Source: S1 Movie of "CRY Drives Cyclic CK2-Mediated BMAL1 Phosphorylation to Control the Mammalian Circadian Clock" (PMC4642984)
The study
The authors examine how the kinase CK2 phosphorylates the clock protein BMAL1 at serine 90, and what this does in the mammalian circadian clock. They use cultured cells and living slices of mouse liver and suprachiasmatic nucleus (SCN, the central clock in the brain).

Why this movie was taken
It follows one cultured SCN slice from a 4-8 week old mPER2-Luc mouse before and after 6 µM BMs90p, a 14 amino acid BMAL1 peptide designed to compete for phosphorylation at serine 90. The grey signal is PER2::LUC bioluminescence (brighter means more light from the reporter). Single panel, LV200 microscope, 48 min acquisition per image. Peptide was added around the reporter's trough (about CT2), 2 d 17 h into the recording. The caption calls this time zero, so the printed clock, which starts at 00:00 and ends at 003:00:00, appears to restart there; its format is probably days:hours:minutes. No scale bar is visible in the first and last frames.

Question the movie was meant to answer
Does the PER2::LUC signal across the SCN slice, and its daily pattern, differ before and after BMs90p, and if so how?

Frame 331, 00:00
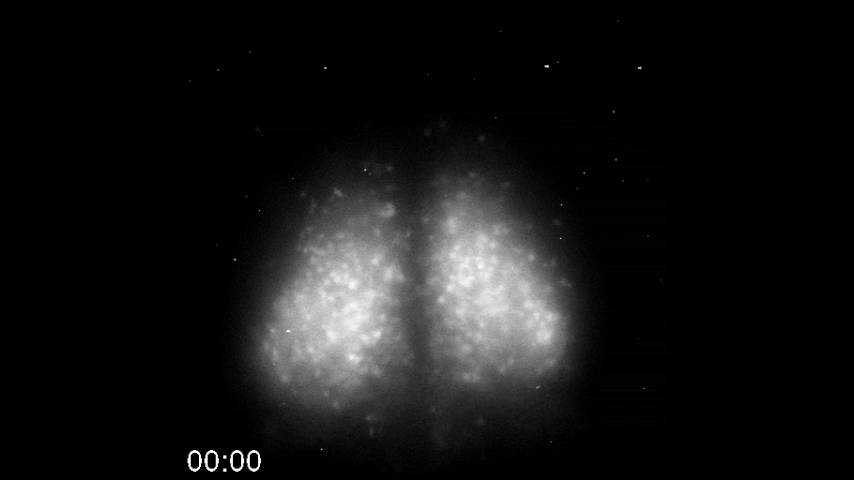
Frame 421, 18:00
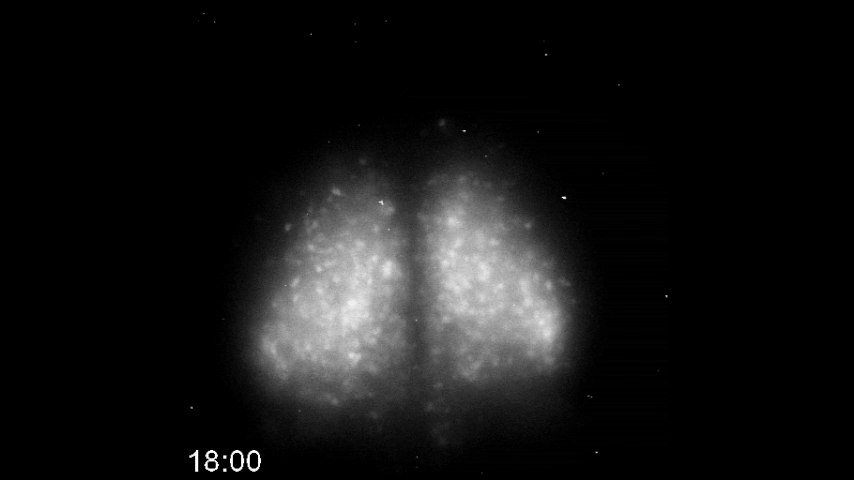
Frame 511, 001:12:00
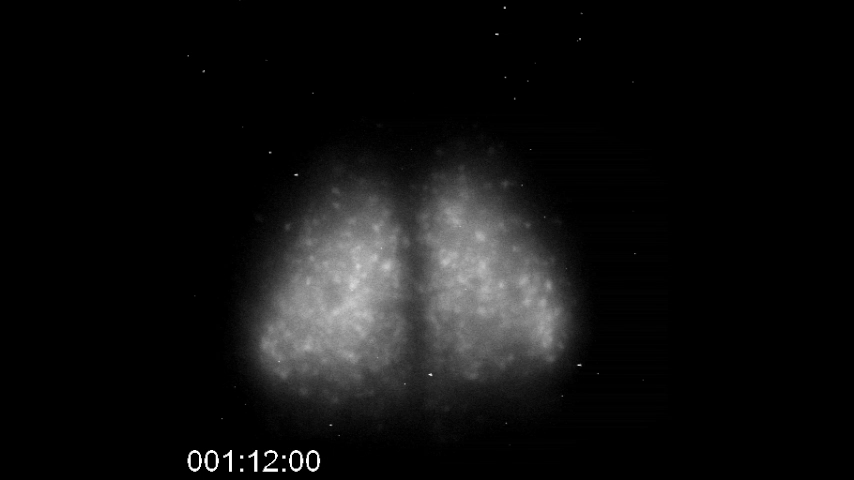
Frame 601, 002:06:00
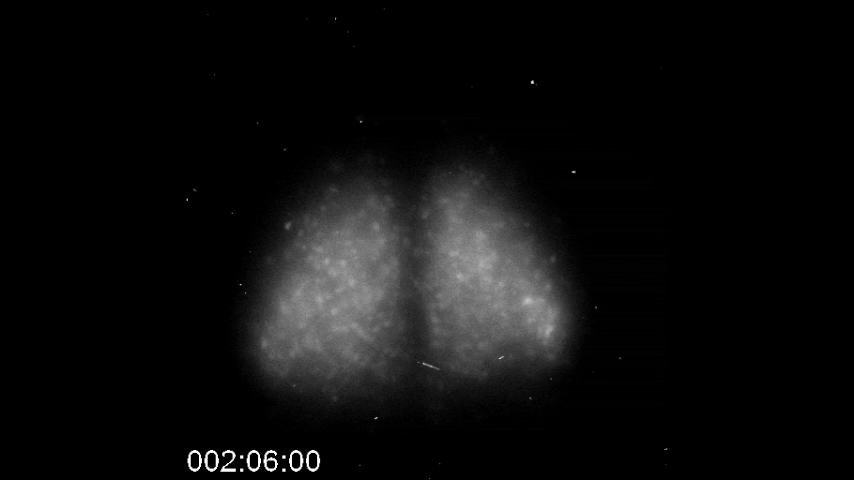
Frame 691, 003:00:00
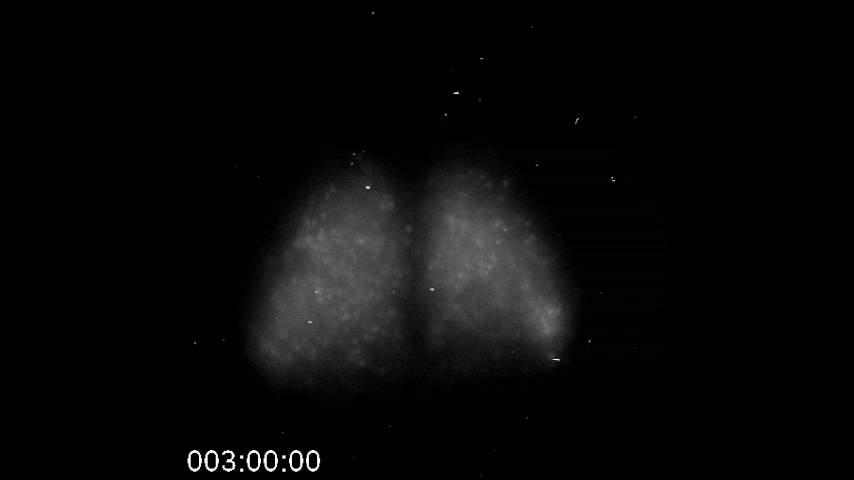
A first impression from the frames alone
Treated SCN may settle into two groups of cells about half a day apart, rather than random desynchrony. Frames: cells in the right outer corner peak near 20-24 h and again near 48-50 h after peptide. Upper medial cells are near their lows then (about 26 h and 50-51 h) and crest near 35 h and 60 h. The opposition recurs for two cycles. Knowledge: SCN coupling can hold groups of neurons at different stable phases, including near antiphase, for example under unusual lighting. Inference: weakened or altered coupling may have left two locally coherent clusters. That would flatten the whole-slice trace while each cluster still cycles, which differs from every cell damping or drifting randomly.

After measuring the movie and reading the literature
Treated brain clock does not split in two
In one cultured brain clock followed after a peptide, timing spread out more than before, but only 12 of 469 small areas ran about half a day opposite to the inner cells in both days measured, so the tissue did not divide into two opposed groups.

There is no vehicle movie or second slice, so the cause of anything seen here is untested. What can be tested is the shape of the timing pattern.

The first reader proposed that the peptide-treated SCN settled into two groups half a day apart: the right outer corner against the left upper medial cells. I measured 139 unique hourly images after despiking and registering them.

The medial cells behave as described, low at 27 and 50 h and high at 35 and 60 h. The corner's stated peaks, 20-24 and 48-50 h, are when it is brightest relative to the slice (ratio peaks 23 and 48 h). Its own light mostly falls in steps, with interior humps at 16 and 41 h, or 19 and 45 h after detrending. Averaged, the corner interior lags the medial cells by 7.2 and then 5.7 h. Resampling its blocks gives wide limits, 5.4-9.7 and 2.5-8.1 h. Only 7 of 25 corner blocks are late by 4-10 h in both cycles; 7 are in step and 4 are opposite. The mirror corner on the left has 1 late block of 29.

Across the slice, 276 of 469 blocks stay within 4 h of the medial cells in both cycles. Sixty-one are early, 26 late and 12 opposite. A planted antiphase group of 10% appears as a distinct peak in the same analysis; the real data show none. A two-peak model is slightly preferred, but its peaks are 4 h apart. So two opposed groups are not supported, although a patch of a few blocks is not excluded.

Timing did spread: coherence in the same unsaturated area is 0.97 before and 0.77 after, more on the right than the left. The pattern is similar in both treated cycles (0.83), so it is not random drift. Several results limit this. The image jumps and sharpens at the join, and heavy blurring raises coherence to 0.91. The corner fits a period of 28-30 h against 24 h medially, so two cycles cannot show a locked offset. Corner phases also change most between cycles.

The paper reports damping without an evident phase shift; Fig 1Ca plots 24 regions spreading after peptide, some flat or opposed to the mean, without comment. S2 and S4 images could not be opened. Damping with regional desynchrony is known, nearest in TTX- and MDL-treated PER2::LUC slices (PMC5770461). What remains new is the agent, in one slice. I infer loosened regional timing, with peptide, medium handling and failing health still unseparated.

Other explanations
1. Two stable antiphase clusters (reader). For: 4/25 corner blocks and 12/469 overall are opposite in both cycles. Against: those counts, no second peak near antiphase, averaged corner lag 5-8 h, mixed phases of 10 corner spots. About 5%.
2. Relative brightness mistaken for a peak. For: the reader's corner times equal ratio peaks at 23 and 48 h. Against: interior humps remain after several detrendings. About 90% as the source of the half-day figure; does not explain all the delay.
3. Focus or handling at peptide addition. For: the image jumps and sharpens, relative contrast 0.028 to 0.037. Against: blurring the post images still leaves R 0.75 (sigma 12) and 0.84 (sigma 20) against 0.98 pre. But at sigma 28 R rises to 0.91, so part of the measured spread depends on sharpness. Resetting by medium or handling is untested. About 30% as contributor.
4. Saturation hides pre-peptide dispersion in the bright centre. For: centre clipped. Against: same outer mask R 0.97 pre, 0.77 post. Contributor only.
5. The corner was already drifting later. For: interior ROI lag 0.9, 1.2, 2.2 h before peptide. Against: its 11 unsaturated blocks have median lags of 0.7 then 0.2 h. Unresolved.
6. Random cell drift. Against: maps repeat between cycles, though the corner changes more (median 2.5 h vs 1.2 h). About 10%.
7. Failing slice. Signal falls steadily to the end; not excluded. About 20% as contributor.

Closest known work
Nearest: PMC5770461 (passages opened). Mouse PER2::LUC SCN slices; wave from medial lip to ventrolateral side; TTX or MDL damps and desynchronises cells, with a regional period map. Same: damping with regional spread. Differs: drug and mutation, not the BMAL1-S90 peptide. What is left as new is only the agent and one slice's phase map.
PMC9578605 (opened): rat SCN, forskolin separates short- and long-period regions.
PMC5179103 (opened): two communities, the lateral one peaking about 1-3 h later; broader phases in long days. Smaller gap, photoperiod not peptide.
PMC6867713 (opened): long-day SCN divides into two sub-clusters, GABA dependent. Closest to the reader's idea; not matched here.
PMC3017566 (opened): untreated adult slices already have a 6.7 h range of cell peak times, with some late lateral regions.
PMC4642984: source, opened. Search for this peptide with desynchrony found no follow-up study (only openings seen).

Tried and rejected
First version of this report called the corner as a whole 'seven hours late'; the block count (7/25 late in both cycles) does not carry that, so it was narrowed. It also inferred that the corner was drifting later before peptide; unsaturated blocks do not show this.
Brightness-based registration gave false drift up to 15 px; local-contrast registration replaced it. Log-polynomial degrees 2-4 and moving-average detrending were compared: corner peaks 18-20 and 44-47 h. First block script crashed, rerun as a check. Four-way k-means always splits a continuum and was not used as evidence. The phase at the corner's inner edge moves with blur, 22.9 to 16.1 h, so pixel-level values there are not relied on.

